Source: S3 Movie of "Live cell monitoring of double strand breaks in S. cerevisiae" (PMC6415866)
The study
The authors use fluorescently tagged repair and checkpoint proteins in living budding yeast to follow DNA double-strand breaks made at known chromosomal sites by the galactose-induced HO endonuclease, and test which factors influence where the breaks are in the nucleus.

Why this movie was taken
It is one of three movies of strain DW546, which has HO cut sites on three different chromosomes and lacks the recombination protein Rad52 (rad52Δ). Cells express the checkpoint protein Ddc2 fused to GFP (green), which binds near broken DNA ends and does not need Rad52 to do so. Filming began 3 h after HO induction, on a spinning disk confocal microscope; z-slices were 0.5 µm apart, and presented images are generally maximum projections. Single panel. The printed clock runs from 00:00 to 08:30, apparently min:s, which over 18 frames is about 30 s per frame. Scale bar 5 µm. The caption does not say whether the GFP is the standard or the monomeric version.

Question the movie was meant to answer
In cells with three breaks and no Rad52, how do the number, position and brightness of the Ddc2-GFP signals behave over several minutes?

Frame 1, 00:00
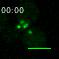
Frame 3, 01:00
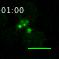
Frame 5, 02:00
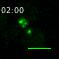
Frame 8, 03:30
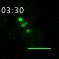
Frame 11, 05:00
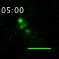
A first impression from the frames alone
The bright break site travels about 1.5 µm, then almost stops once its partner joins. Seen, by eye estimate: from 00:00 to 03:30 the bright focus shifts mostly in one direction by roughly 1.5 µm. From 04:00 to 08:30 it stays within about 0.4 µm, with steps averaging about half those of the outlying focus, while another focus makes a move of about 0.9 µm. The notes record the merger but not this change in mobility. Known: persistent breaks in yeast can be held at the nuclear envelope or pores. Inference: the joined site may have become anchored, or a larger assembly may be slower. Alternatively, a turn that carried it may simply have ended, or a bright spot may be located more precisely.

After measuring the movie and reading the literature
A broken-DNA spot travels, merges, then stays put
In one yeast cell the brightest broken-DNA spot drifted about 1.6 micrometres to near where a quieter spot already sat, appeared to fuse with it and stayed there, but the drop in step size is not statistically secure and nothing shows that fusing held the break in place.

In one of one cell, the travel is seen but the claim that merging slows the break is not established. The step-size test came out against it (p = 0.14), and tests for anchoring (depth, an envelope marker, many cells) cannot be run here.

This yeast cell has induced breaks on three chromosomes, lacks Rad52 and shows about five Ddc2 spots, which mark broken DNA. The brightest moves 1.62 µm between frames 1 and 8, tending to continue in one direction, then from frame 9 stays within 0.27 µm of its mean position. The fitted signal of two spots is roughly kept in the single later spot, so an apparent merger is supported in projection. Localisation error is about ten times smaller than the steps.

Mean step falls from 0.30 to 0.18 µm, but one 0.62 µm step in a crowded frame carries much of this. Shuffled steps give p = 0.0005 only with the cut point fixed in advance; freeing it gives 0.13, or 0.03 with random directions. The outlying spot is a poor comparison: it swings from side to side together with the bright spot (x-step correlation 0.90). The unmerged middle spot steps only 0.20 µm.

The most telling check is the partner. Before merging it already stepped only 0.17 µm, about 0.44 µm from the later resting place. A wandering break reaching an already quiet partner is therefore the simplest account. Against it, the merged spot is more tightly confined (radius of gyration 0.15 µm) than the partner was (0.26 µm).

No other movie of five clearly repeats the claim. In S8 an apparent merger leaves 10 s steps unchanged (0.157 and 0.168 µm), but 30 s displacement falls from 0.39 to 0.24 µm, with overlapping spots. In S5 two unmerged spots shift and then settle, but mostly through one shared jump between two frames, perhaps slip of the cell or stage, so it shows only that such shifts occur.

A review lists Rad52 among the needs for Mps3 association, though a pore route remains possible. Published one-break and two-break foci have similar mobility, at a much shorter time scale. The source paper reports coalescence without Rad52; I found no mobility measurement around merger. The tag is ordinary eGFP, which may help spots stick. What remains new is a single track; its cause is untested.

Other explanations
1. Docking at the nuclear envelope or a pore after merger (about 10%). Needed tests (envelope marker, depth, mutants) cannot be run here. For: persistent breaks bind Mps3 and pores (PMC5113167); merged radius of gyration is below the partner's. Against: partner already had short steps; the review lists Rad51 and Rad52 among requirements for Mps3 association and this cell is rad52Δ, though the pore route is listed separately and not excluded.
2. A larger assembly moves less (about 5%). For: signal roughly the sum of two; S8 30 s displacement falls. Against: one-break and two-break Rad52 foci have similar mobility (PMC7924958, a check, at 20 ms steps); S8 10 s steps do not fall.
3. Mainly nuclear roll, rotation or cell slip that then ended (about 20%). For: shared x-motion of bright and outlying foci; S5 shows a shared jump of two unmerged foci, so frame shifts of this size occur in the set. Against: foci moved differently between frames 1 and 8 and the partner moved little. Roll in depth could still do this.
4. Identity swap in frames 4-7 (about 5%). For: overlapping spots, one 0.62 µm step. Against: brightness favours the chosen link (amplitudes 206 and 204 in frames 4 and 5).
5. Better localisation of a brighter spot: rejected, error 0.01-0.03 µm. A merged centroid averages two spots, which may shrink apparent motion; not tested.

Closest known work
Nearest: PMC6415866 (opened; the source paper): same foci coalescing without Rad52; no mobility measurement in the passages read.
PMC7924958 (opened): one-break v two-break Rad52 foci, similar focus mobility; differs in marker, Rad52 presence and 20 ms time scale.
PMC5113167 (opened in passages): review of persistent breaks at pores or Mps3; not linked to merger.
PMC7000754 (opened in passages): Rad52 droplets fuse and the repair centre is moved to the nuclear periphery; depends on Rad52, absent here.
PMC12325611 (abstract only): Arp2/3 and break mobility.
Left as new: only a single-cell track of a bright Ddc2 focus travelling, merging and then staying confined.

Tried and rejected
Whole-cell drift correction: registration too noisy. Localisation noise: too small. Step-size test: not significant. Free change point: p = 0.13 or 0.03 depending on the null. In-plane rotation correction: not made; middle-focus correlations with outlying x-motion are just 0.13 and 0.46. S5 as a control for nuclear motion: downgraded after rechecking, since most of its shift is one shared jump between two frames. S8 as a repeat: ambiguous. S1 and S2: too crowded.

